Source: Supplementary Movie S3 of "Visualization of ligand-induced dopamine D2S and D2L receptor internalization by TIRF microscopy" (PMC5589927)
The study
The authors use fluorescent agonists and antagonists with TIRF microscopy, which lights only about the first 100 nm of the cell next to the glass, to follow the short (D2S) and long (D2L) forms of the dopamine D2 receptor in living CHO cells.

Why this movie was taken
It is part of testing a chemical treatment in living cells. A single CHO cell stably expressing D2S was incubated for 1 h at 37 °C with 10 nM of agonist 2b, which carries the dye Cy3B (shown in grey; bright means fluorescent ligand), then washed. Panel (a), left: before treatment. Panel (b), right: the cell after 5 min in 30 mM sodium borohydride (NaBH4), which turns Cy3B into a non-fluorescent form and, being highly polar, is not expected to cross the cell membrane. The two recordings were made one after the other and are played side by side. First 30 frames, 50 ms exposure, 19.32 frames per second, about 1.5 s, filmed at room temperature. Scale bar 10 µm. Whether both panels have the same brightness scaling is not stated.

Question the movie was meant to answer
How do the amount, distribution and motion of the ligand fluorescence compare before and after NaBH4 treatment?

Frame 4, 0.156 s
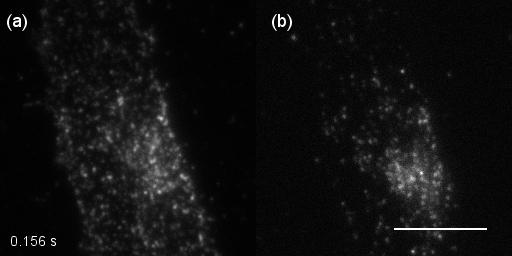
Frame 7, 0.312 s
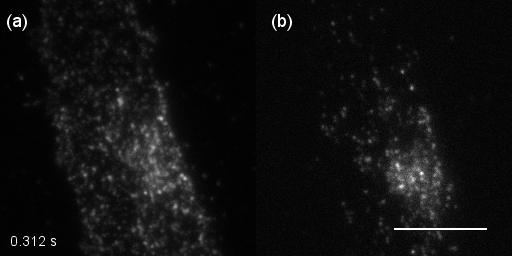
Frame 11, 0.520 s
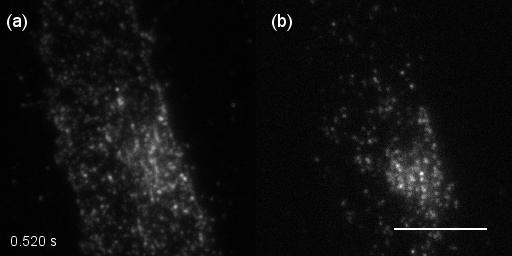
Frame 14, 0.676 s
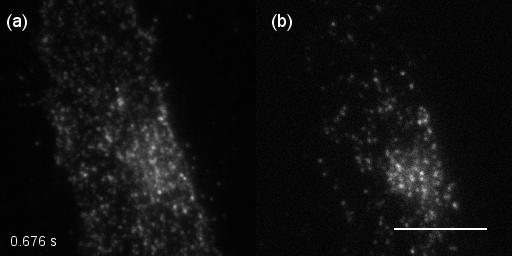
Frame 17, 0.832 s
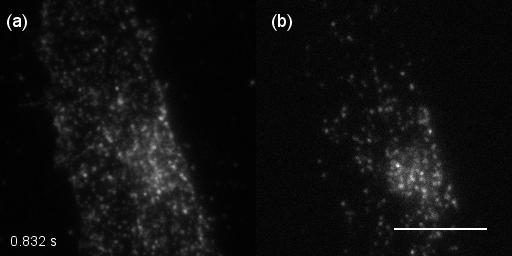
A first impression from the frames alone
A borohydride-resistant punctum runs about 1.9 µm in a line and then reverses. Seen: one dim punctum advances along the long axis at a mean of about 1.7 µm/s, turns near 1.196 s and returns about 0.9 µm near the same line by the end. Established: a receptor diffusing near 0.1 µm²/s would usually move well under 1 µm in this time, whereas microtubule cargo often moves straight and reverses. Inference: dye that both resists NaBH4 and travels like motor cargo is the movie's best single sign of ligand inside an endosome. The speed is brisk for room temperature. The punctum fades near 0.468 s and is seen again by 0.624 s, so its identity across that gap is assumed.

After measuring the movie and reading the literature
One internalised-drug spot runs straight, then reverses
In one cell whose surface dye had been chemically switched off, a single remaining spot of fluorescent dopamine-receptor drug slid steadily about 2 µm along a nearly straight path and then turned back faster, as a small vesicle pulled by motor proteins would, though no test of motors was made.

What could not be tested comes first. This is one event in one treated cell. No microtubule marker, Rab marker or nocodazole exists here, and no second treated cell was filmed. The other recordings do not help either: copies of the run implanted in them were recovered in only 6 of 36 (S1), 7 of 36 (S2) and 2 of 36 (panel a) trials, against 26 of 36 in panel b. That no such run turned up there means little.

The observation itself holds. Borohydride should darken surface Cy3B and leave ligand inside the cell. On the sparse left side of the treated cell, one spot moves 2.05 µm along the long axis in frames 1-24 without a single backward step (23 of 23), then returns 0.89 µm in six steps (6 of 6). It averages 1.75 µm/s outward, slows before the turn and comes back at 2.86 µm/s. It is undetectable only in frame 10, and each half is directed by itself. The return is shifted sideways by 0.12-0.22 µm, so it did not exactly retrace its path.

Distance alone would not show transport, because surface receptors in the antagonist movie can diffuse more than 1 µm in 12 frames and pass a loose filter. Persistence is the evidence. Simulated free diffusion and diffusion along a line almost never yield it, even at diffusion rates well above those measured in this cell. Straightness is not unique: a panel-a spot scores 0.87 against 0.92, and the ranking of this track depends on detection threshold.

The best reading is motor-driven intracellular cargo, about 75%. That the spot is inside the cell rests on the paper's population result that antagonist fluorescence nearly vanishes after borohydride while a third of the agonist signal remains. Endosome, microtubule, motor type and bound receptor are inferences. Directed motion of a surface receptor at about 2.5 µm/s has been described in neurons, in far shorter bouts, and completeness of the reduction was not measured in this cell.

The authors mention the dynamics of internalised compartments in one sentence, as evidence of viability; all figures and the full text contain no directed track. Bidirectional endosome motion at such speeds is well documented, nearest in Rab5 endosomes and quantum-dot EGF. What remains new is a single example with a borohydride-resistant D2 agonist. It modestly supports the claim that residual spots are intracellular, for this one spot only. It gives no frequency and no mechanism.

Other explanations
1. Random linking of flickering spots: about 1%. Visible frame by frame; frame-shuffling gave 0 directed tracks in nearly all runs, 1 in two runs at the loose criterion.
2. Free or edge-confined diffusion of an unreduced surface receptor: about 4%. For: diffusing S1 receptors move 1-1.5 µm in 12 frames and pass the loose filter. Against: best 18-frame straightness is 0.72 among 534 S1 tracks, and 0.92 here; sign tests. The S1 pixel size was assumed equal.
3. Directed surface motion, as in neuronal EphB2 (peak about 2.5 µm/s, nocodazole-insensitive): about 7%. The speed matches. Against: those bouts last about 0.1 s, and surface dye should be reduced; NaBH4 completeness in this cell was not measured.
4. Flow or sliding along the cell edge or a membrane ridge: about 5%. The path is near the left margin; panels are offset about 10 px by a coarse registration, so its distance to the edge is unresolved. A neighbour on the same line moves the other way, against bulk flow.
5. Two particles swapping at frame 10, or spots along a tubule: about 3%; both halves are directed by themselves.
6. Actin/myosin cargo: counted within the 75% as the non-microtubule part, about 10%; not tested.
Remaining 5% unassigned.

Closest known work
Nearest opened: PMC3167862 (passages read): GFP-Rab5 early endosomes in RPE and HeLaM cells, inward and outward tracks, constant-speed segments up to about 8 µm/s, long inward movement dynein-dependent. Same kind of motion; different label and cells, with the motor tests lacking here.
PMC3447934 (passages read): quantum-dot EGF in A549 cells, trajectories made of directed phases along microtubules separated by non-directed ones, slowed about 30% by paclitaxel. Same approach of following ligand after uptake; different receptor and label.
PMC5589927 (source, opened): same movie, 'dynamics' only.
PMC13016606 (passages read): dynein-dynactin in HeLa, about 1.2 µm/s, about 2.7 µm, same-track reversals about 3% of runs; motor imaged, not ligand.
PMC6297241 (passages read): directed surface motion of EphB2, the main alternative.
PMC12633164 (passages read): D2S in Rab7a/VPS35 endosomes of neurons; no vesicle speeds in those passages.
PMC8401772 (passages read): quantum-dot D2L at the surface, limited internalisation.
PMC10662051 (abstract only): vesicles with dynein and kinesin-3 reverse without regulators.
Fichter 2010 (quantum-dot GPCR endosomal trafficking), cited in PMC8401772, was searched for but not found.
Left as new: one such run with a one-dye small-molecule D2 agonist after borohydride treatment.

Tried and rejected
Using S1, S2 and panel a as negative controls was rejected: implanted copies of the run are mostly missed there (6, 7 and 2 of 36).
A loose 12-frame filter (net over 0.7 µm, straightness over 0.75) also hits S1 receptors: 4, 5 and 0 in three windows at the low threshold, 1, 0 and 1 at the high one; in panel b 2 and 1, in panel a 0 and 1. Rejected as a test of directedness.
A second slower track in b (0.94 µm, straightness 0.79) falls to 0.52 over 18 frames, so it is not counted as a run.
Two arcs in the mean image (x 110-122, y 108-133; x 118-124, y 75-92) are several spots or partial tubules.
Panel-a candidate (85,102)->(89,110), net 0.97, straightness 0.87 was not convincing by eye in dense labelling, but is not excluded.
Brightness: median peak 11.6, the same as left-side spots; 8 off-cell spots (5.5) are too few for a single-dye standard.

